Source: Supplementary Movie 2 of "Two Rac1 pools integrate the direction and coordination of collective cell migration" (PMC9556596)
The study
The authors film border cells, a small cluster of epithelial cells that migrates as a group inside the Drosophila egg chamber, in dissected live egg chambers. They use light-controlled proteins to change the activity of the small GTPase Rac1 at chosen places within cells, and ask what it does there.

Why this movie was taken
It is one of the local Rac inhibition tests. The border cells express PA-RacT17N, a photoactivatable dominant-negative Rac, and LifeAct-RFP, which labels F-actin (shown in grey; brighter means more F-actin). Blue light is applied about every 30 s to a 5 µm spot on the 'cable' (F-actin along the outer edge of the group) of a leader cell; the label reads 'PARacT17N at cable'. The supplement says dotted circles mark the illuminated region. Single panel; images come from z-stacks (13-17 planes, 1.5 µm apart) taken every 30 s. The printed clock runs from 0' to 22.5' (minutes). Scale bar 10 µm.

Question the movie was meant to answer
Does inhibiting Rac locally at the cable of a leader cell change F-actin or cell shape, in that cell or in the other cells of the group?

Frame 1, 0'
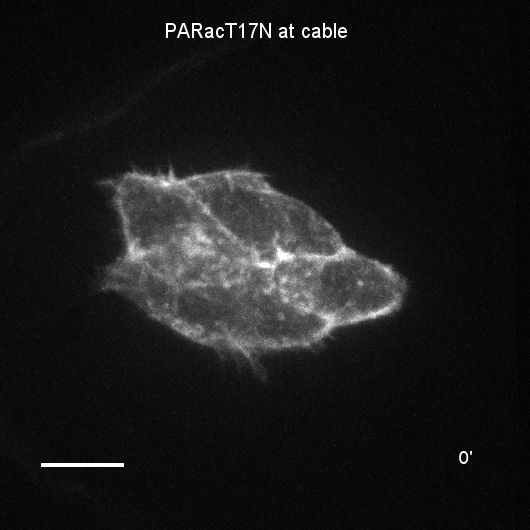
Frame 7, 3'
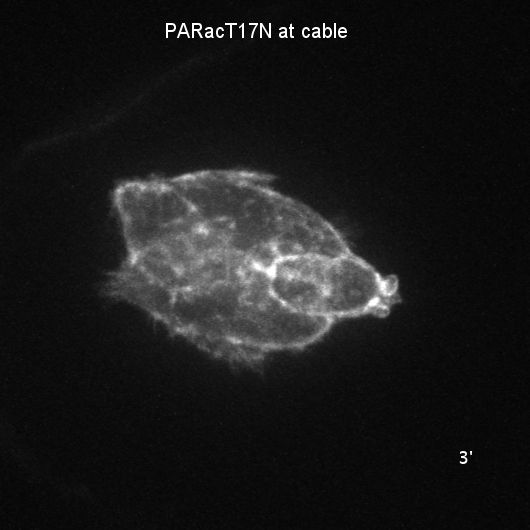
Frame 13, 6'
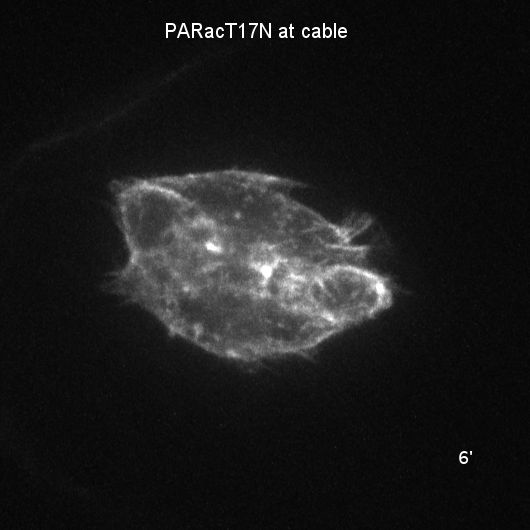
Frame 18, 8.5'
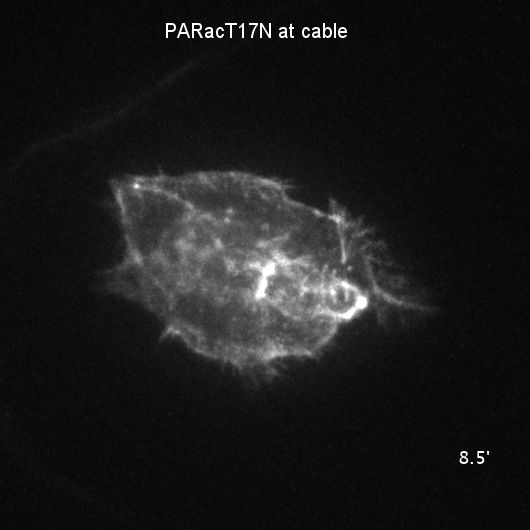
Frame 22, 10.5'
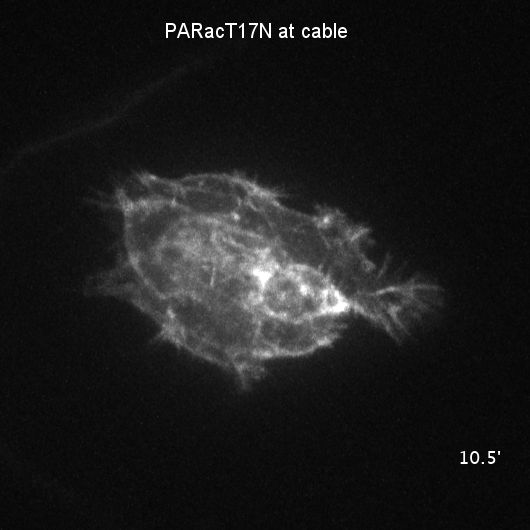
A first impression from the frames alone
The leader looks two-lobed, and the front lobe empties into or vanishes beside the rear lobe; the final small round cell may not be the whole leader. Seen: from 0.5' a dark, round front compartment and a brighter rear compartment lie within the leader's outline. By 7' each has its own F-actin rim, with a waist between them. The front compartment shrinks to a small ring by 8.5' and is no longer distinct at 9-10', while the rear one remains and matches the later round body. Inference: a transverse contractile ring may drive cytoplasm rearward; the dark front zone may be the nucleus being forced back; or the rear compartment may be a separate cell, such as a polar cell, and the true leader has collapsed or slid in depth. The last option would change which cell is said to have rounded up and halved its length.

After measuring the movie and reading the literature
Front of leader cell retracts behind its neighbour
In one movie of one fly border-cell cluster lit near the leader's edge to block Rac, the free front half of the lead cell shrinks away in about ten minutes while a neighbour advances over its place; its 'two lobes' are probably parts of one cell, but this cannot be proved without the separate depth slices, and the cause is untested.

What cannot be tested comes first. The movie is a projection without membrane, nuclear or polar-cell marker, so whether the two lobes are one cell is an inference. It is one cell in one movie; 0 of 2 other movies inspected repeat it. My ring trace, meant to test for a septum, failed its control.

What is seen: the front cell has a dim front part and a brighter rear part from the first frame. The front shrinks from 69 µm2 to 25 at 7 min, 13 at 8.5 min and 3 at 10.5 min. An independent dark-area threshold falls too, although brightening of the interior exaggerates that. Drift and repeated frames do not explain it.

The front is as bright as neighbouring border cells; it is the rear that stands out. The paper's images are 3D reconstructions of stacks, so the rear may be seen through other cells. One outline encloses both parts at 3 min, and no line crosses the cell in the first frames. A partial transverse arc appears in 6 of the first 19 frames.

The collapse is lopsided: the upper rim moves down about 5.7 µm while the lower rim hardly moves. Meanwhile the upper neighbour sends filaments across that flank, near the light spot in Fig. 3a. A symmetric contractile ring and a nucleus pushed back as a unit both fit poorly. A polar cell is unlikely.

The best reading, about 70%, is one leader cell whose exposed front retracts and which remains as the small round body. Several measurements limit this. The early boundary lies 1.5-4 µm behind the neighbour notches, so contacts may not set the neck. The rear fills inconsistently. More footprint is lost than gained, so part of the cell moved in depth or thickened. A separate overlapping cell, about 15%, stays open, and the first reader's caution about identity is fair.

In Movie 3, Rac inhibition at the protrusion also makes the lead cell retract, as one uniform body, so retraction is not specific to cable inhibition.

The paper prints four stills and reports growing protrusions in the treated cell and others, measured in ten groups. In this example the growing protrusion appears to belong to the neighbour. Which cell received the light is uncertain, since the spot lies close to both. Loss of the lead by neighbour exchange is known. What remains new is one example of a lit cluster; its cause is untested.

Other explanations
Separate rear cell, true leader lost in depth (about 15%). For: brighter rear, late transverse arc, rear resembles the final round cell, no z-planes to exclude it. Against: no line across the outline in f1-5; one oval at f7; the front shrinks smoothly onto the rear.
Rear compartment is a polar cell (about 3%, within the above). Against: LifeAct-RFP is slbo-driven, and slbo is largely border-cell specific (established knowledge); myosin-rich polar cells of Movie 1 are central, with dim LifeAct interior. No polar-cell marker in this movie.
Nucleus forced back (about 15% as a contributor). For: starting dark area is about 6.5 µm across, nucleus-sized. Against: it shrinks in place rather than moving rearward as a unit. No nuclear marker.
Transverse contractile ring driving cytoplasm rearward (about 8%). For: late waist, partial arc, brightening front rim and blebs. Against: early shrinkage without a waist, one-sided collapse. Myosin was not imaged here; the paper reports cable myosin falling after this treatment (Fig. 4e-h).
Spontaneous neighbour exchange or rotation unrelated to the light: not excluded; no matched unlit movie of this length.
Drift, bleaching or splice artefact: under 2%.

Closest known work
Nearest, opened in part: PMC5382290: a border cell may hold the lead and later be at side or rear, by rotation or neighbour exchange; cell volume relatively stable. Same: loss of the lead position. Left as new: one example in which a lead cell near a Rac-inhibition spot loses its exposed front one-sidedly while its neighbour protrudes.
PMC9556596 (source, opened in part): same movie; reports cable loss and protrusion growth, not front-cell collapse.
PMC6718686 (opened in part): Misshapen loss lets several cells protrude and alters contractility at protrusion bases. Differs: genetic loss, no leader collapse in the passages read.
PMC10723291 (abstract only): loss of Rac pathway fragments a worm leader cell. Differs: no fragmentation shown here.

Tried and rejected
Ring tracing as a septum test: rejected, since it finds a rear arc in frames with no visible line. Automatic tip threshold: unreliable in several frames, replaced by the axial kymograph and inspection. Rear filling as evidence of cytoplasm transfer: inconsistent between positions and frames. Volume conservation: not testable from a projection. Light-spot position: the movie frames carry no visible circle, so it was read by eye from Fig. 3a. Movies 5 and 7 were opened but not analysed. Literature searches were broad; the older photoactivatable-Rac border-cell paper was not found, so nothing is claimed from it.

